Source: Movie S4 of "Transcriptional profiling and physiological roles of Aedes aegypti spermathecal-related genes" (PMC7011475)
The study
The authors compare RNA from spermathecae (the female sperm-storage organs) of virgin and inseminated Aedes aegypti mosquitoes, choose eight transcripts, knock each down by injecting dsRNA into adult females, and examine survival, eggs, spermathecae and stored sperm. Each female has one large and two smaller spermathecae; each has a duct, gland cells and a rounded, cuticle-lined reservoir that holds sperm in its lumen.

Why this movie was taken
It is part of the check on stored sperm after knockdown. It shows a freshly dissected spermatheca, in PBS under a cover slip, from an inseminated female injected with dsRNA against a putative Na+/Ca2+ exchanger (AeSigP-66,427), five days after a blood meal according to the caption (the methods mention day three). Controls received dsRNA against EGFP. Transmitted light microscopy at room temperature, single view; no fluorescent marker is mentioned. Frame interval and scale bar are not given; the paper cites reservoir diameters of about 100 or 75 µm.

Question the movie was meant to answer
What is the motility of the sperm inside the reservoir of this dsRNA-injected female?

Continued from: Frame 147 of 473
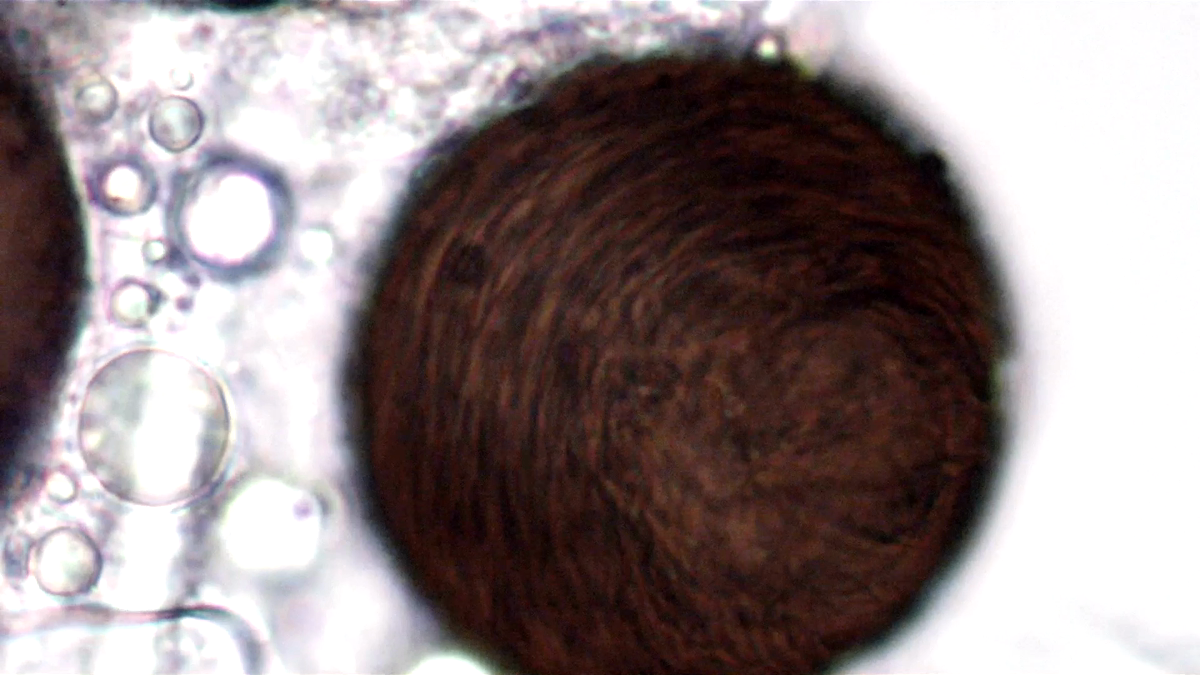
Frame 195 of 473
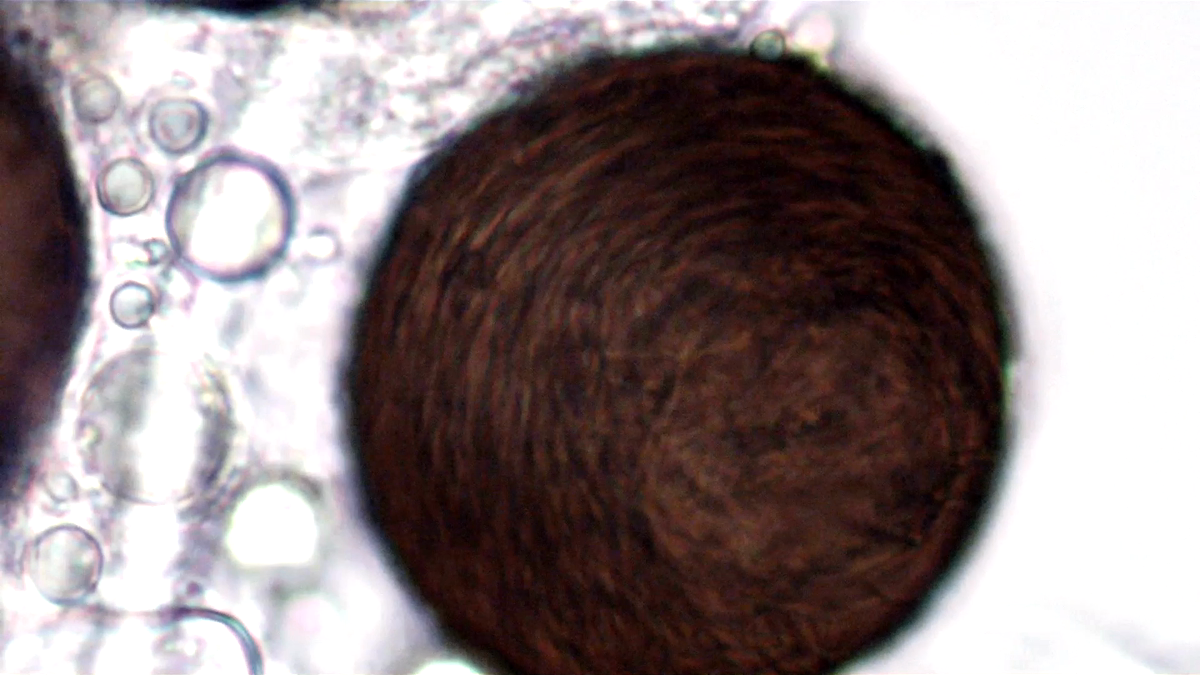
The packed sperm keep their coiled order as the focus moves back to a depth it passed through shortly before the frame 131 view. Over the first few frames the large vesicle beside the neighbouring reservoir loses its crisp outline and the wall disc fades, as a fixed cuticular feature at another depth would. Shorter, more broken streaks still curve round the off-centre core, probably because the long flagella pass obliquely through this plane.

The return to this depth is informative. The strands now in view are the same ones, in the same places, as when the focus crossed this level about 40 frames earlier, so the sperm did not rearrange while they were out of view. Once the refocusing ends, soon after the start, the vesicles are steady and the strand pattern holds in both arcs and core, including the dark streak in the middle of the core. Neither swimming nor restrained beating shows here, though the cause of that stillness is not revealed.

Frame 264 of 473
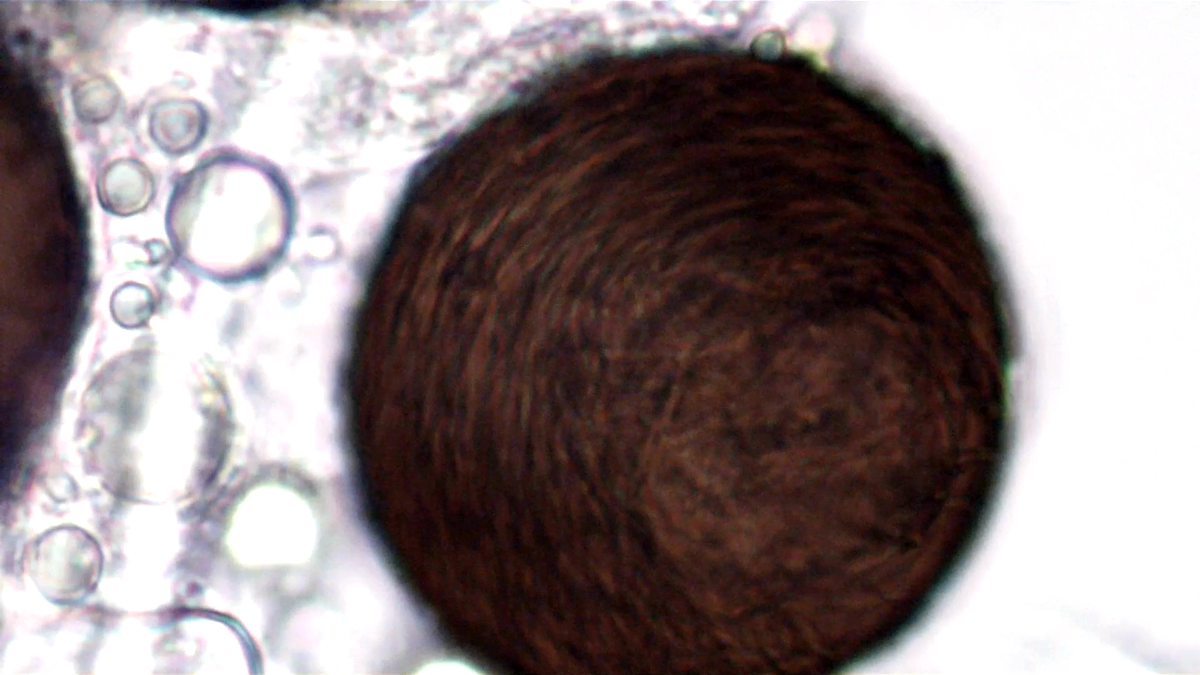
The sperm are staying where they are in both the aligned layer and the core, which argues strongly against transport. The vesicles beside the reservoir keep the same rims throughout, so nearly the same depth is being compared across 69 frames. Individual streaks can be matched from start to finish: a pale strand partway between the wall and the core keeps its place and slant, and the dark streak in the core persists. Typical displacement is below about 0.2% of the reservoir's width, and a circulating mass would have replaced this pattern.

The slight brightening and fading of streaks in place is no more than video flicker and shows no wave, so it is not a sign of beating. Sliding exactly along shared paths would be harder to see, but strands with visible ends stay put too. Some persistent marks, such as the thin straight line crossing the arcs, may lie in the capsule wall instead.

Sperm look crowded and stationary here, but stillness alone does not show that they are dead, nor that exchanger dsRNA caused it.

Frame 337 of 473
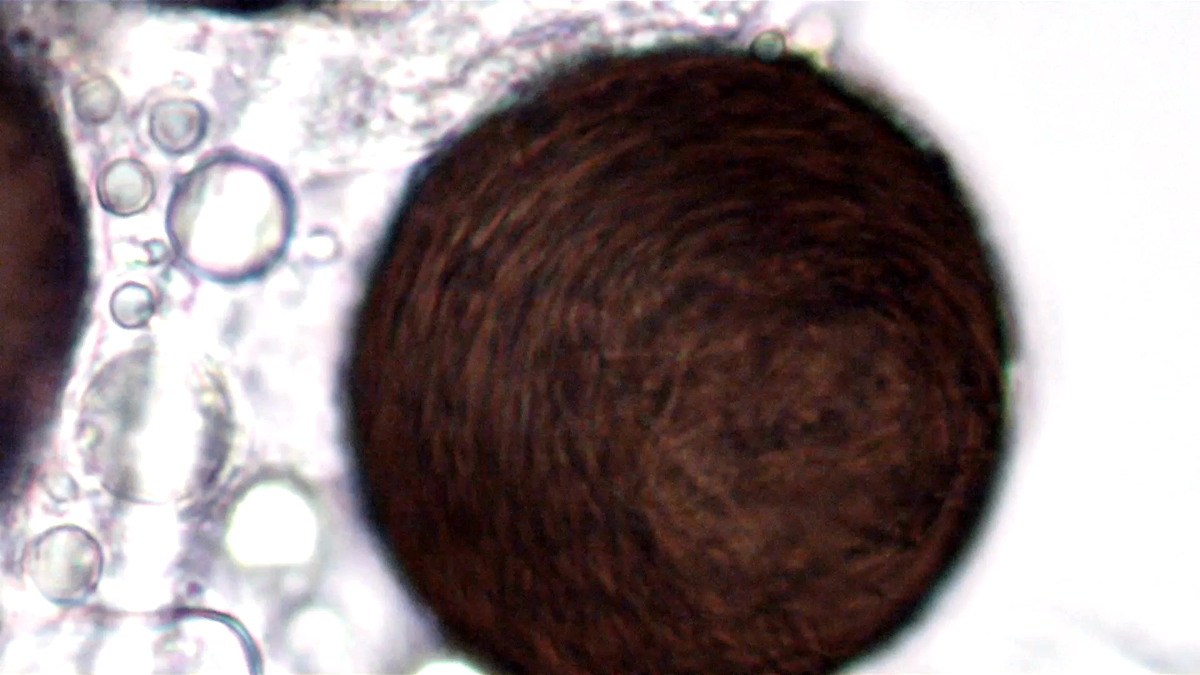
The sperm mass stays as it was, extending the absence of transport at nearly the same depth by another 73 frames. The vesicles beside the reservoir keep their rims and positions, and strands in the aligned layer can still be matched: the pale slanted strand, a short bright one nearer the core and the dark gaps between their neighbours all hold their places. The dark streak in the core also persists.

This stillness is not how crowded Aedes sperm must look. In the study's EGFP-dsRNA control, filmed one day after mating, an equally packed reservoir redraws its strand pattern almost completely within a few frames. Dense packing alone therefore does not stop visible movement, although that control is a different female at a different time after mating. Some of the most fixed marks here, including the straight line crossing the arcs, may be cuticular and would stay still even if sperm beneath them moved.

The store remains full and ordered, with no sign of sperm loss or unpacking.

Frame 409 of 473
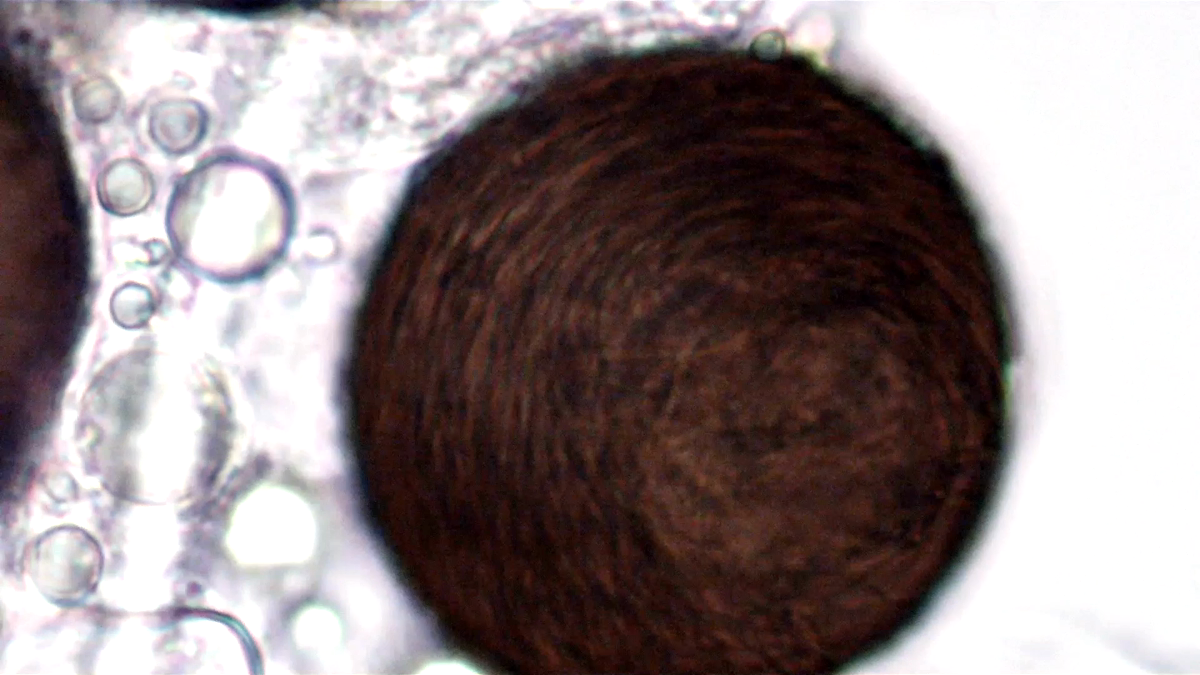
The sperm stay packed in the same coiled store, with no detectable transport over another 72 frames. In the aligned layer, the pale slanted strand and the short bright one nearer the core keep their places, and the dark streak in the core persists. Strands soften and sharpen together across much of the layer, without any wave or direction that can be followed, as video flicker would make them do.

Outside the capsule, by contrast, something does move. A small dark granule emerges from the rim of the bright vesicle and creeps along it, and the droplet below becomes smaller and more distinct, while the larger vesicles hold their positions and rims. Loose material is probably drifting in the PBS; it gives no sign of altered secretion. The recording can therefore show slow movement in the preparation, yet the sperm show none.

The store is retained and orderly without demonstrable swimming, and this female alone cannot tie that stillness to exchanger knockdown.

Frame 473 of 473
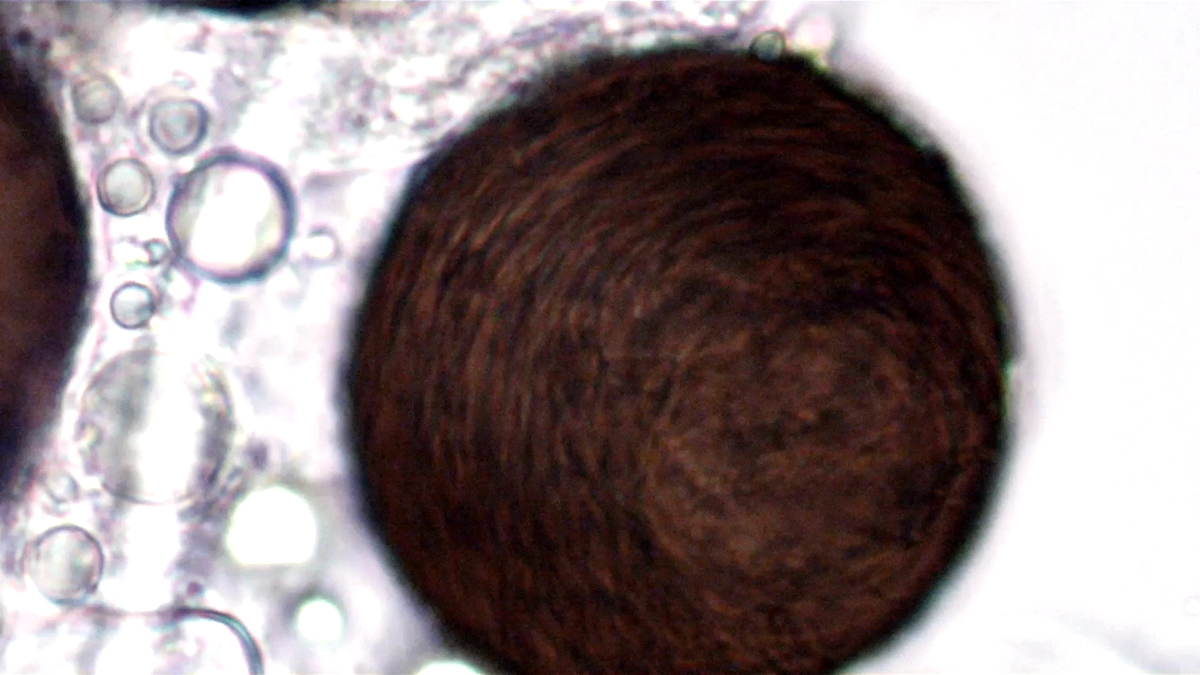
The sperm show no transport through the end of the movie, in the aligned layer or in the core. Fine texture across the reservoir is redrawn at once in the last frame, as at frame 25, and this is another video refresh rather than a burst of swimming. The pale slanted strand keeps its place, and the dark streak in the core, although grainier, keeps its place and shape compared with the previous refresh, so no slow rearrangement had been masked.

Outside, the small granule continues to creep away from the bright vesicle and the droplet below it sharpens further, while the sperm beside them stay put.

The female has retained a full, coiled store of sperm that look immobile in the layers filmed. Stored sperm of the study's EGFP-dsRNA control move rapidly inside the capsule, so reduced motility after exchanger dsRNA is a reasonable reading. The control was filmed one day after mating, however, and movements too small to displace a strand would escape notice.

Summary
The spermatheca keeps sperm alive for fertilizing eggs, inside a cuticular reservoir served by gland cells and a duct. Here the reservoir stayed intact and heavily stocked from frame 1 to frame 473. Packed, evidently long sperm formed co-aligned arcs around an off-centre, less ordered core. Long flagella confined by a rounded wall would produce such coiling.

The sperm did not visibly move. From frames 1 to 104 strands could be matched one for one. The focus then moved quickly (frames 105-112), crept on to about frame 138, and returned at frames 147-153; all large changes of strand pattern fall in these shifts, and tissue outside the capsule changed with them. The level seen from frame 153 is one the focus had crossed at about frame 111, and its strands were unchanged on return. From frame 153 to 473 arcs and core kept their pattern. The small steps at frames 17, 25, 145 and 473 belong to a video refresh every eight frames. The kymograph, sampled at the capsule edge, records the focus shifts but does not measure sperm. Elapsed time is unknown.

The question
Within what this recording can resolve, the stored sperm in this reservoir are immobile. Strand patterns separated by 128 frames at steady focus still correlate at about 0.93, and over about 70 frames strands typically shift by less than about 0.2% of the reservoir's width. The same measure readily detects movement in the study's EGFP-dsRNA control (Movie S2), where the pattern correlation falls to 0.24 after two frames and to almost nothing after eight. In other work too, Ae. aegypti sperm are rapidly motile while stored (PMC6898104). A granule and a droplet outside the capsule did drift, so slow movement in this preparation was recordable.

Stillness is not death. In Movie S5, from the same knockdown, sperm released by breaking a reservoir spread out and move. Movie S3, the knockdown one day after mating, also shows a nearly unchanging pattern. These films agree with reduced motility inside the reservoir after exchanger dsRNA, but the control was filmed one day after mating rather than days after a blood meal, each film shows one preparation, and the knockdown itself is not seen here. Speed cannot be given without a frame interval, and twitches too small to shift a strand remain possible.

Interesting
The stored sperm form aligned arcs and a less ordered, off-centre core at several depths (frames 1, 131, 264). I am fairly sure of the pattern. The rapidly moving control sperm show a similar arrangement, so it probably comes from packing long cells in a sphere and needs no arrest. Labelled sperm heads and confocal stacks of intact reservoirs would test this.

Crowded sperm can move vigorously (Movie S2), so crowding alone does not easily explain the arrest. Changed lumen ions or secretions, low oxygen, or time in PBS could. In ant queens near-anoxia in the spermatheca immobilizes stored sperm and sustains their viability (PMC9977914); whether anything similar happens here is a guess. Age- and time-matched controls, filmed at known intervals after dissection and then ruptured, with luminal Ca2+, Na+ and oxygen measured, would separate these.

A round dark disc emerges by about frame 131, sharpens by 139, stays fixed and fades with refocusing. It is probably in or on the capsule wall, perhaps a gland-ductule entry where secretions reach the sperm, but that identity is a guess, and a droplet against the capsule is an alternative. Electron microscopy, or cuticle staining with gland-cell labelling, could test it.

